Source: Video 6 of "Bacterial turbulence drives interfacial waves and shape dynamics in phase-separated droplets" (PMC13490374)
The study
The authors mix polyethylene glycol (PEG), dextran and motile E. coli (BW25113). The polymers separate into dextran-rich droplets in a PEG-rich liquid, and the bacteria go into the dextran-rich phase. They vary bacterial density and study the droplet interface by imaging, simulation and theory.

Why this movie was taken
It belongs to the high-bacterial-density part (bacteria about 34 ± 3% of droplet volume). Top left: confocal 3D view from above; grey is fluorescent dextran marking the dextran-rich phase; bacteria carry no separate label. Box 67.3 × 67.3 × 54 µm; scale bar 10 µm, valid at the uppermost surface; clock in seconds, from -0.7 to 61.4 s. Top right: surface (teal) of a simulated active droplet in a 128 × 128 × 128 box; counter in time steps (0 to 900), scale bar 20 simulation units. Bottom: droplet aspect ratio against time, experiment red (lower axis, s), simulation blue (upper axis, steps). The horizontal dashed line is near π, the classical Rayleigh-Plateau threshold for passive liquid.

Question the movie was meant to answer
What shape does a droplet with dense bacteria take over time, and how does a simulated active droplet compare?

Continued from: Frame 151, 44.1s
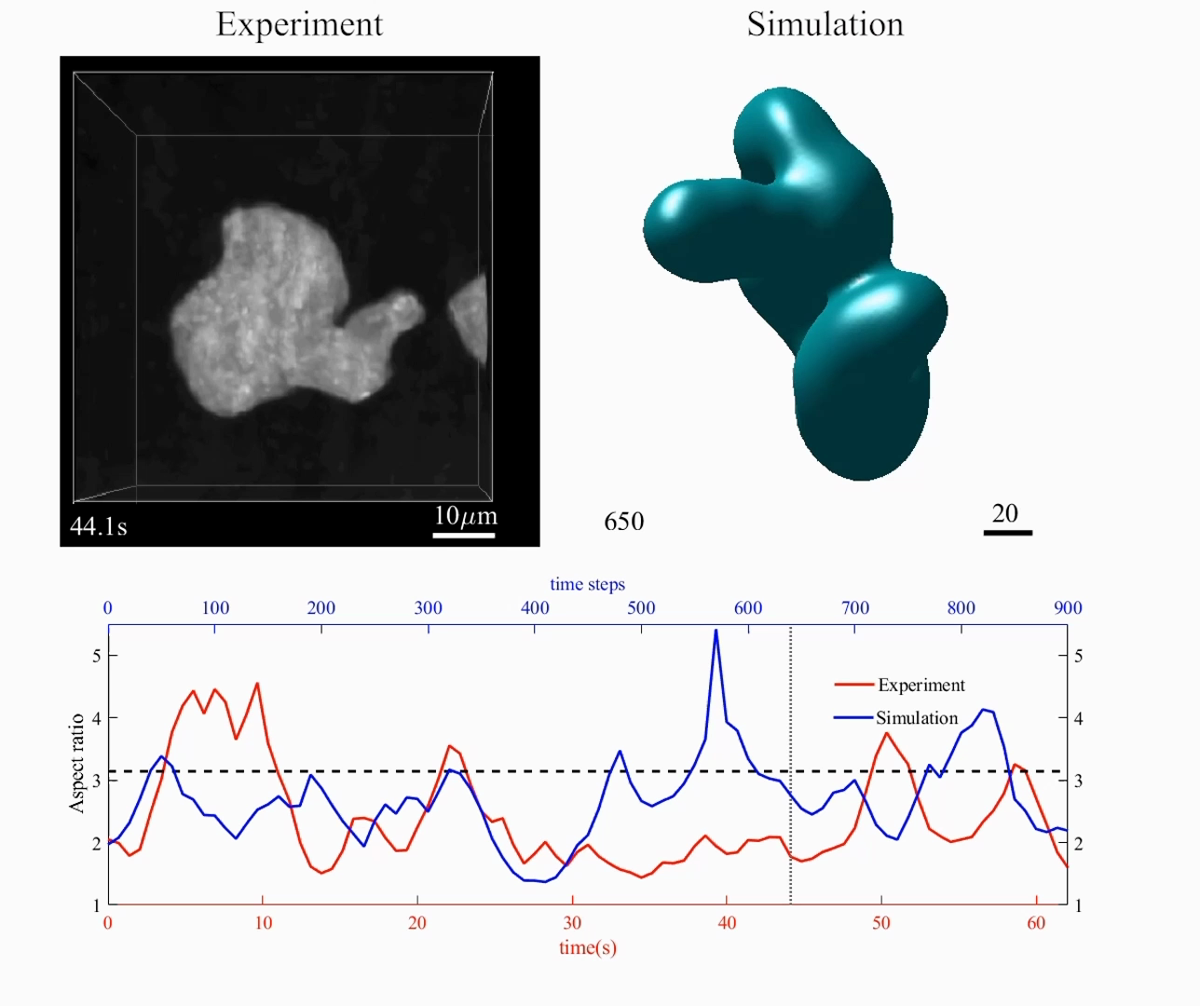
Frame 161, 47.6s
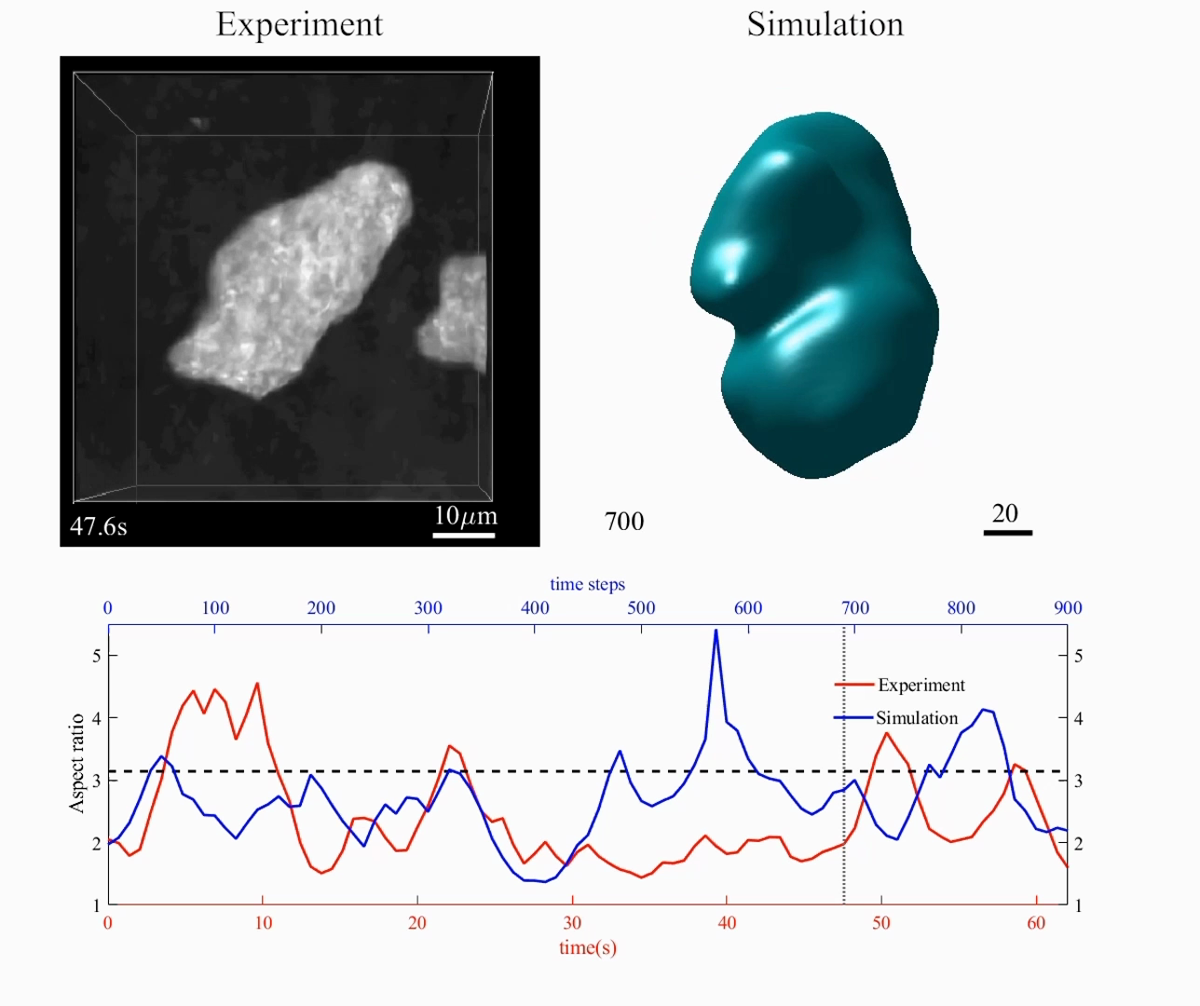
The bacteria let the hooked body collapse and then, almost at once, drive it out along a new axis. The knobbed tip is absorbed by 44.8 s, the arm shortens into a stubby lobe, and the clefts fill by 46.2 s. Tension favours each of these steps, probably aided by swimmers no longer pushing into the arm. By 47.6 s opposite ends have advanced along a diagonal, leaving a body about 48 µm long and 20 µm wide, with a small foot at one end. Aligned pushers would drive this outflow.

The stretch may be smaller than it looks, however. At 46.2 s the outline was nearly round while the aspect ratio was already about 1.85, and it has since risen only to about 2.0. Part of the long axis probably swung out of depth into view. The neighbour also changes from pointed to rounded to footed.

The simulated droplet absorbs its hump and merges its side arm into a grooved body. Its ratio dips to about 2.5, then rises to about 2.9 despite the compact outline, again suggesting hidden depth.

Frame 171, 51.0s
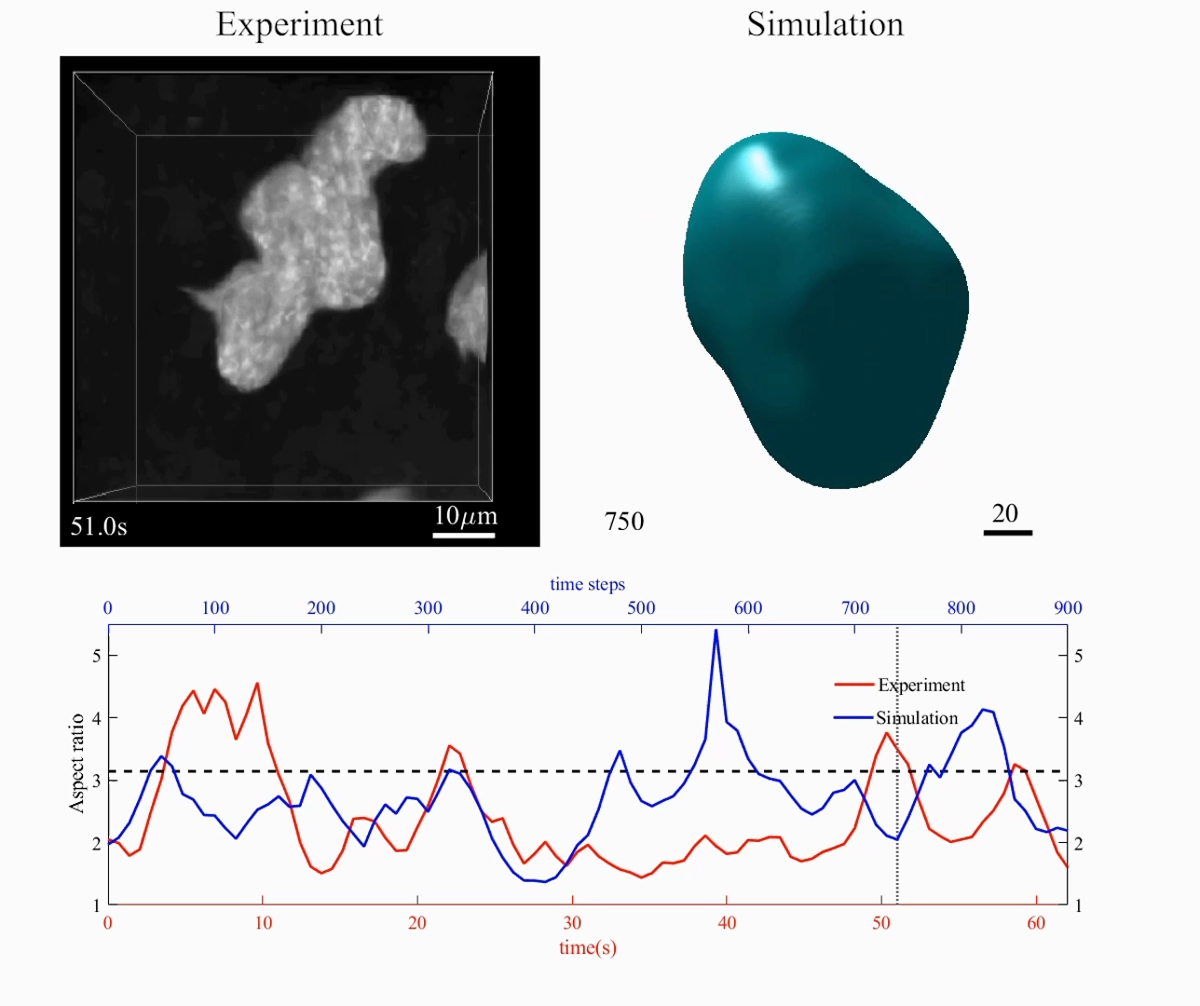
The bacteria now truly lengthen the droplet, then buckle it into a zigzag, repeating the sequence seen near 22 s. By 49.7 s the upper end has narrowed into an arm about 10 µm wide, taking the body from about 50 to 58 µm. Rotation out of depth cannot explain this, because the aspect ratio also climbs, from 2.0 to about 3.75 at 50.3 s. Aligned pushers would drive this outflow. The arm then hooks over and the middle bulges, leaving three offset lobes by 51.0 s, as expected if extensile alignment bends, though orientation remains unseen.

The foot shrinks to a thin spike, perhaps a remnant of fluid draining back as pushing there fades, or a few swimmers still pushing. The ratio has been above π for under 2 s, ending near 3.5, and the waists remain about 10 µm wide, so pinching is not close.

The simulated droplet does the reverse: tension probably helps fill its groove, and it compacts, its ratio falling from about 3 to 2.1.

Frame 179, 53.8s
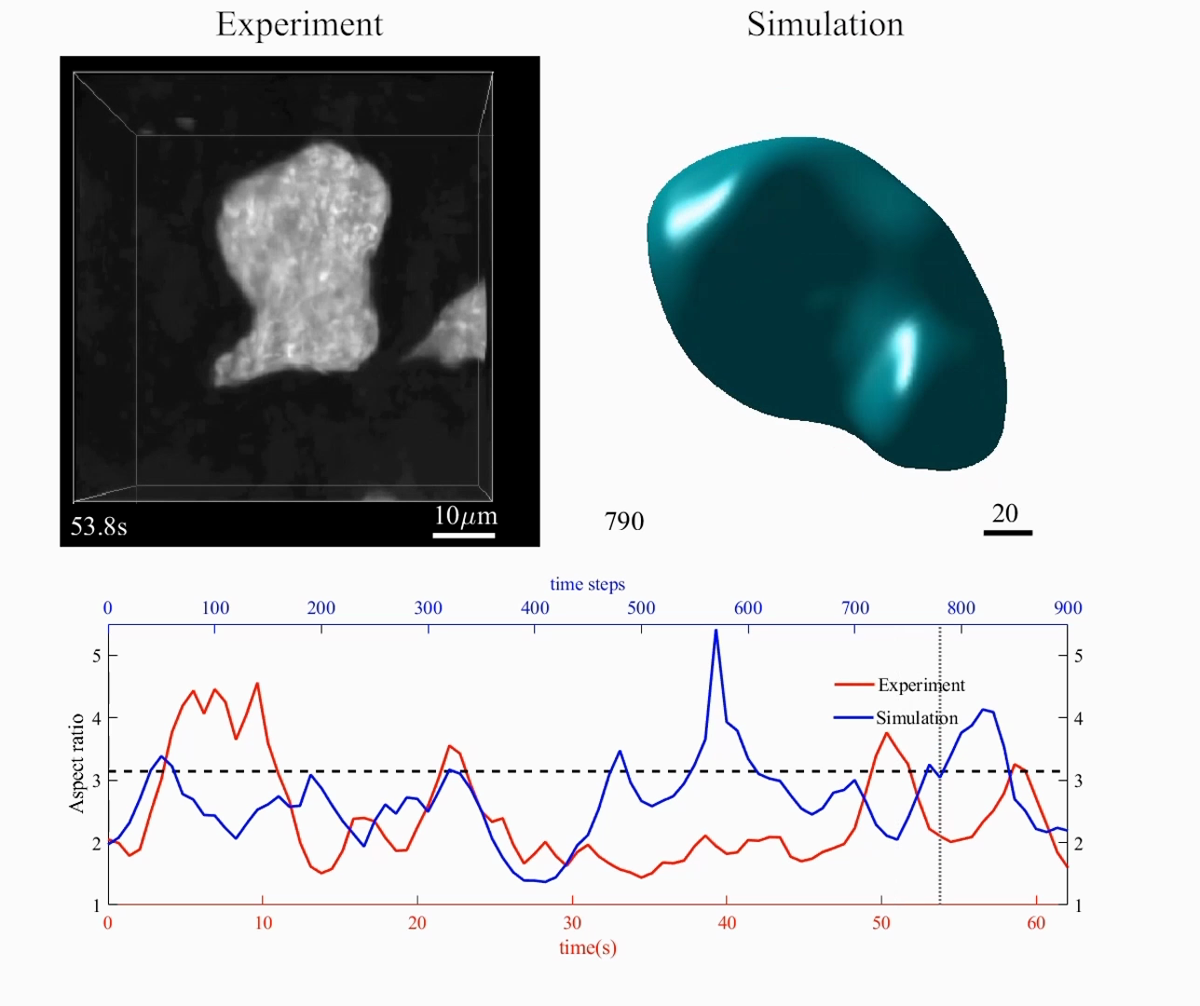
The zigzag collapses into a thicker body, and a new foot grows sideways from its lower end, probably because bacteria stop pushing along the axis and start pushing there. The offset lobes merge by 52.4 s and the upper hook is absorbed by 53.1 s, shortening the droplet from about 54 to 44 µm by 53.8 s and leaving an upper lobe about 27 µm wide. Tension favours this compaction, probably helped by cells whose alignment has broken up. It would not, however, draw out the pointed foot, which starts by 52.4 s and persists at 53.8 s, so local outflow probably drives it. The old spike thins to a thread as its base is absorbed.

The aspect ratio falls from 3.5 to about 2.1, ending an excursion above π of only some 2.5 s, with no pinching. The neighbour sharpens into a point that comes within about 2 µm in projection at 53.1 s without visibly merging, though the two may lie at different depths.

The simulated droplet again does the opposite: a blunt arm narrows behind a new concavity, and its ratio rises from about 2.1 to just above 3.

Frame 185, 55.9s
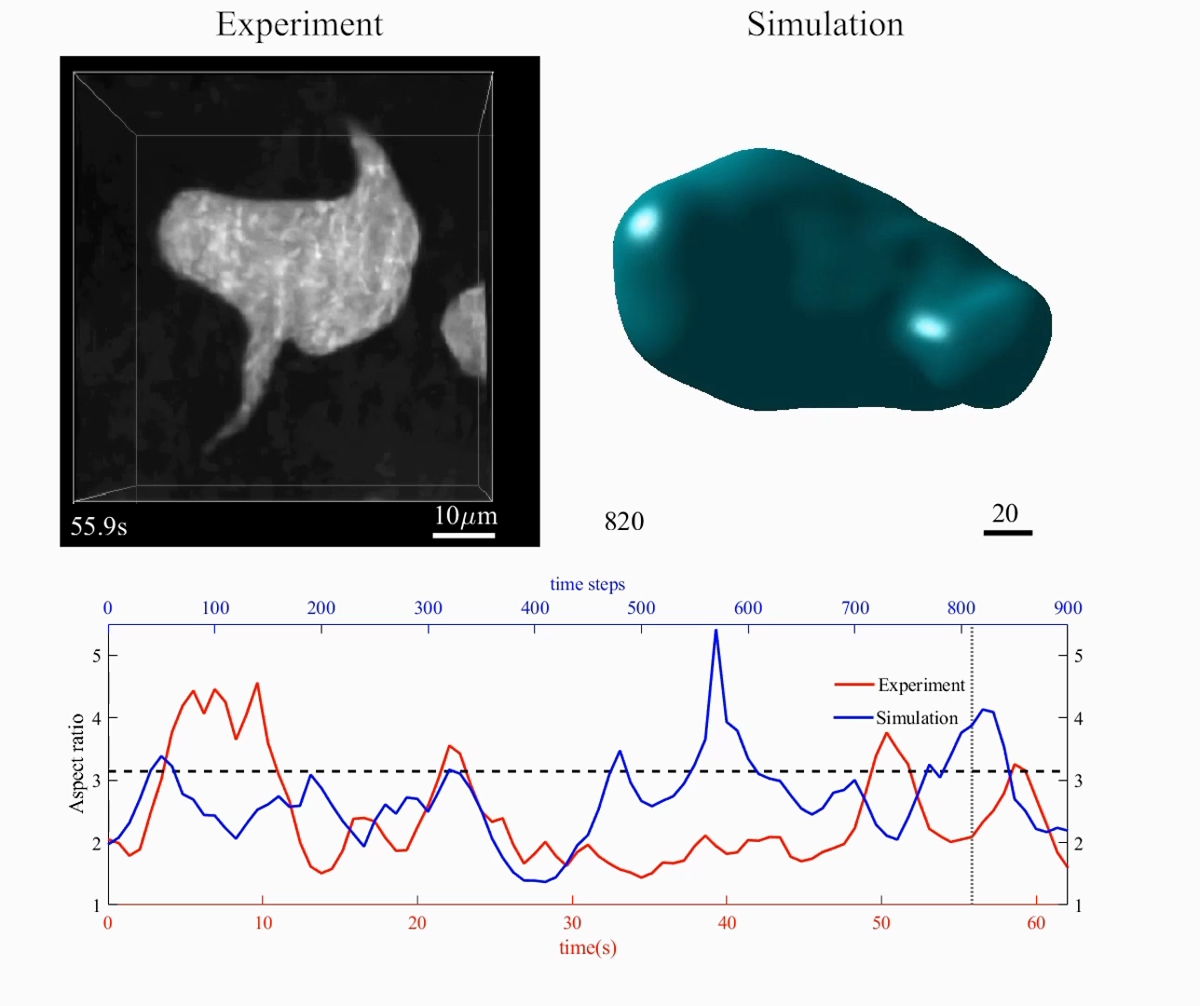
The compact body becomes branched, growing three arms in different directions, probably because separate groups of bacteria push outward at once. The foot extends first, its tip advancing about 6 µm by 54.5 s (roughly 8 µm/s) before slowing and thinning into a thread. From 54.5 to 55.9 s, a curved horn grows from the opposite upper corner while a blunt arm, about 9 µm farther out than at 53.8 s, pushes sideways and the flank between them sinks. Tension would erase these arms and concavities. Lengthwise streaks in the body and toward the horn hint at alignment, though cells are not resolved. The slowing, tapering leg may be outrunning its supply of cells and fluid.

The aspect ratio stays near 2 because outgrowth in several directions cancels as elongation. The neighbour's point rounds off within 0.7 s.

The simulated droplet instead fills its lower concavity and stretches, its ratio rising from about 3.1 to 3.9, above π without splitting.

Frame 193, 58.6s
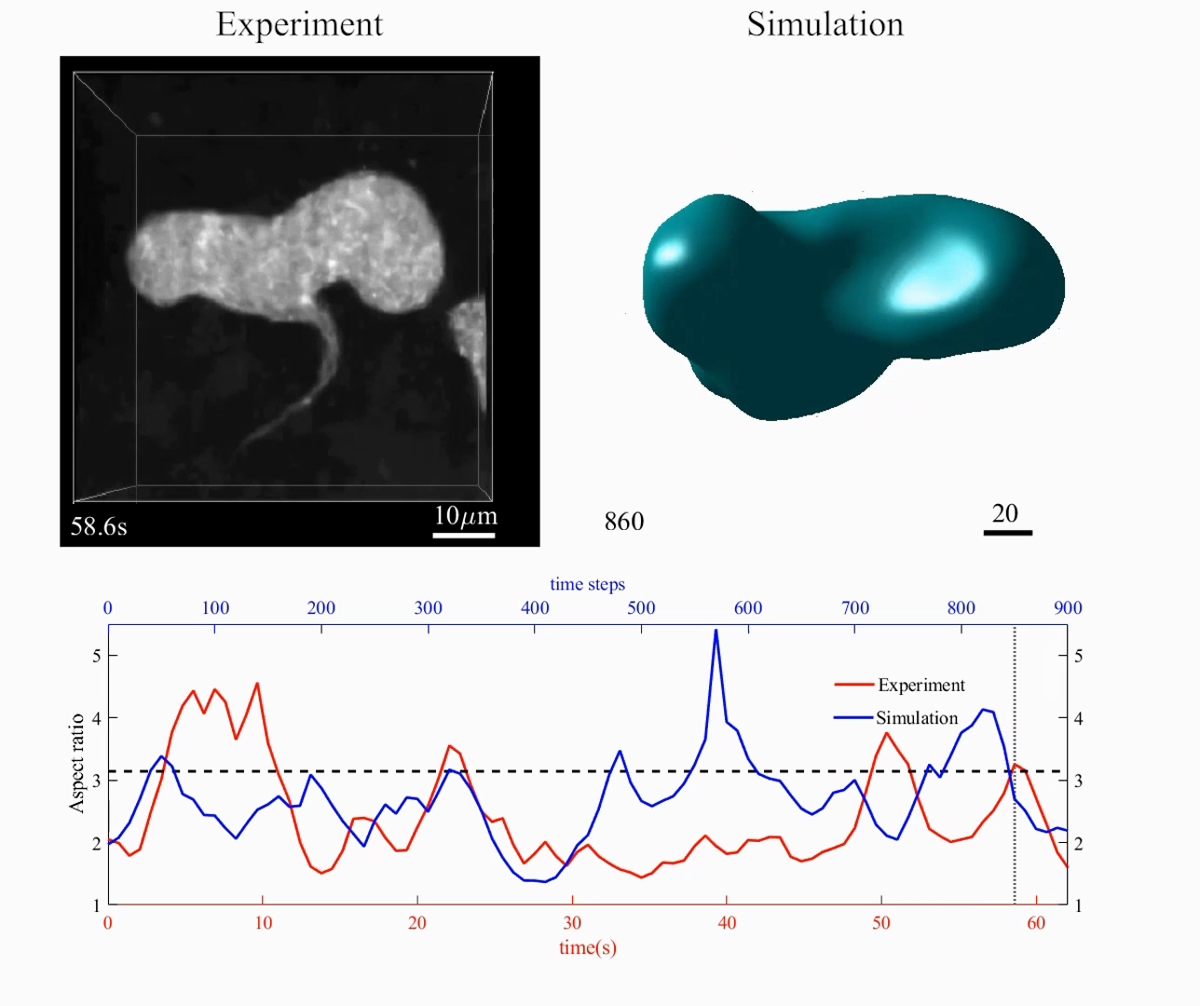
The droplet loses its three-way branching and stretches mainly lengthwise, bending first one way, then the other, probably because the bacteria now push largely along one axis. The horn thins to a thread by 56.6 s and is gone by 57.2 s, as tension would achieve once cells stopped feeding it. The ends then curl up around a sunken upper flank. By 58.6 s that flank is shallower, and a new notch opens below, beside the leg. The body grows from about 42 to 50 µm, and the aspect ratio climbs from 2.1 to about 3.25, just above π, so aligned pushers probably supplied both the stretch and the buckling.

The leg drains into a curved tail roughly 25 µm long and 1-3 µm wide without visibly breaking. Such a slender passive thread should eventually pinch, so one or a few swimmers may be sustaining it, as motile E. coli do when they push membrane tubes out of lipid vesicles (PMC9407364), though slow breakup is equally possible.

The simulated droplet again diverges: its ratio peaks near 4.1, then falls to about 2.7 as a lower lobe grows.

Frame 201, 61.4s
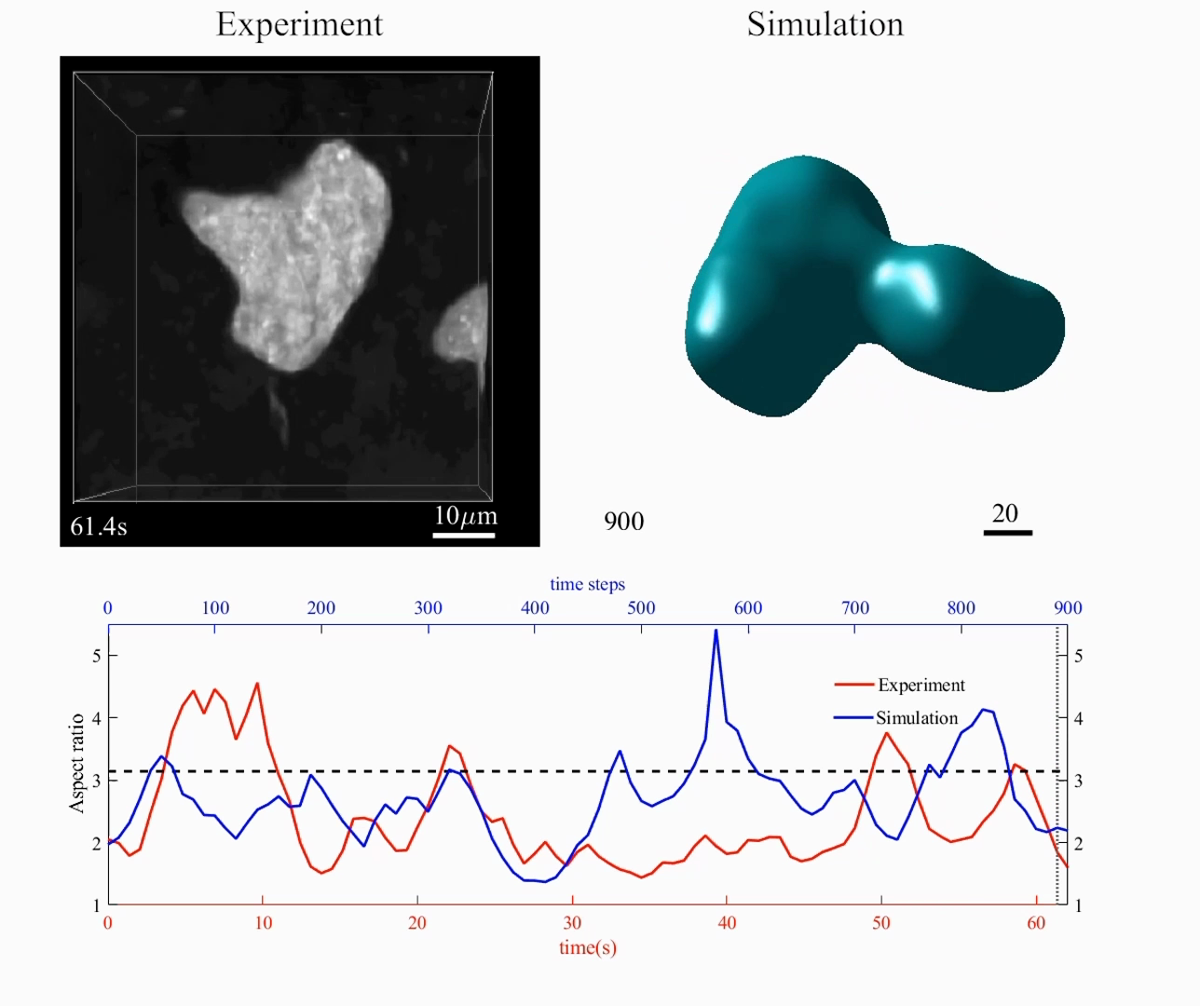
The bacteria fold the stretched droplet about its middle, ending the last lengthening within a second or so. From 59.3 to 60.7 s the ends swing up and together while the lower flank pushes out about 8 µm, leaving a three-cornered body about 34 by 37 µm. Tension could shorten the bar but would not sharpen a V or drive out the flank, so this again looks like aligned pushers buckling. The aspect ratio falls from about 3.25 to 1.8, after only about 1 s above π.

The tail straightens, then fades to an isolated-looking strand about 10 µm long. It has probably pinched off, with the rest drawn into the body, though a link too dim to see remains possible. Thin threads may therefore break while the thick main body never visibly splits. The images at 60.7 and 61.4 s look identical, so this is no evidence of rest.

The simulated droplet also folds, then opens a waist between two lobes, its ratio falling to about 2.2. Both droplets keep stretching, bending and recompacting without settling into spheres, though their traces do not match moment by moment.

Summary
Motile *E. coli* confined in a dextran-rich droplet push on its boundary while interfacial tension pulls it toward a sphere. In this movie neither wins. The droplet branches by 2.1 s and stretches into a column whose aspect ratio exceeds π from about 3.5 to 11 s, peaking near 4.5. Its neck stalls at about 5 µm from 9.0 to 10.3 s, then refills, leaving a compact body by 13.8 s. The compact body then elongates again, which tension alone could not do. Further stretches above π come near 22, 50 and 59 s, each ending in kinking or folding, with lobed, compact or hooked phases between. Aligned pushers driving fluid along their axis, then buckling, would explain these cycles, but neither cell orientation nor flow is imaged. Tension probably helps absorb arms and spikes once pushing stops. At 61.4 s the droplet is three-cornered, beside a probably detached strand. Eleven of the 91 experimental images repeat the one before, so brief pauses are not evidence of rest.

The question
Partly answered. The dense droplet takes no stable shape: it keeps switching between compact, elongated, bent and branched forms, with an aspect ratio of about 1.45-4.5 (compare -0.7, 13.8, 32.4, 51.0 and 61.4 s). The paper's companion movies tie this to dense bacteria: droplets without bacteria look round, and low-density droplets of similar size only undulate, with an outline no more than about 1.4 times longer than wide. The simulated droplet also stretches, bends and recompacts, with a ratio of about 1.4-5.4, and crosses π without visibly splitting. The likeness is in behaviour, not timing, and the simulation looks smoother, without threads. Neither main body visibly breaks above π, most tellingly from 3.5 to 11 s. Whether activity suppresses pinching stays open, because none of this gives the breakup time of an equally stretched passive droplet, and the movie follows only one full droplet.

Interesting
1. Several arms are about 10 µm wide, and two advance at nearly 5 µm/s. Collective flow may set a preferred jet width; confidence is low to moderate. In dense *E. coli* layers the size of collective eddies follows the height of the channel (PMC6877613), so droplet size may set the width instead. Measuring widths across droplet sizes, bacterial densities and tensions, with labelled cells and flow tracking, would separate these.

2. Lengthening repeatedly ends in bending (near 4.8, 22.1, 51.0 and 60 s). This suggests an extensile bend instability; confidence is moderate for the pattern, low for the mechanism. Imaging the orientation of sparsely labelled cells would show whether alignment bends before the surface does. Motility-deficient (*motA*) cells at equal density should abolish the cycle.

3. The thick neck recovers by 13.1 s, whereas the thin tail seems to break by 60.7 s. Perhaps only necks wide enough for collective flow are rescued, while threads shed small droplets; confidence is low to moderate, because another movie of the paper also shows thin threads lasting seconds and then coming away. Labelled bacteria would show whether threads contain cells, as the tubes that *E. coli* push out of lipid vesicles do (PMC9407364), and stopping motility mid-neck, with a flagellar-motor inhibitor, would show whether pinching then proceeds.

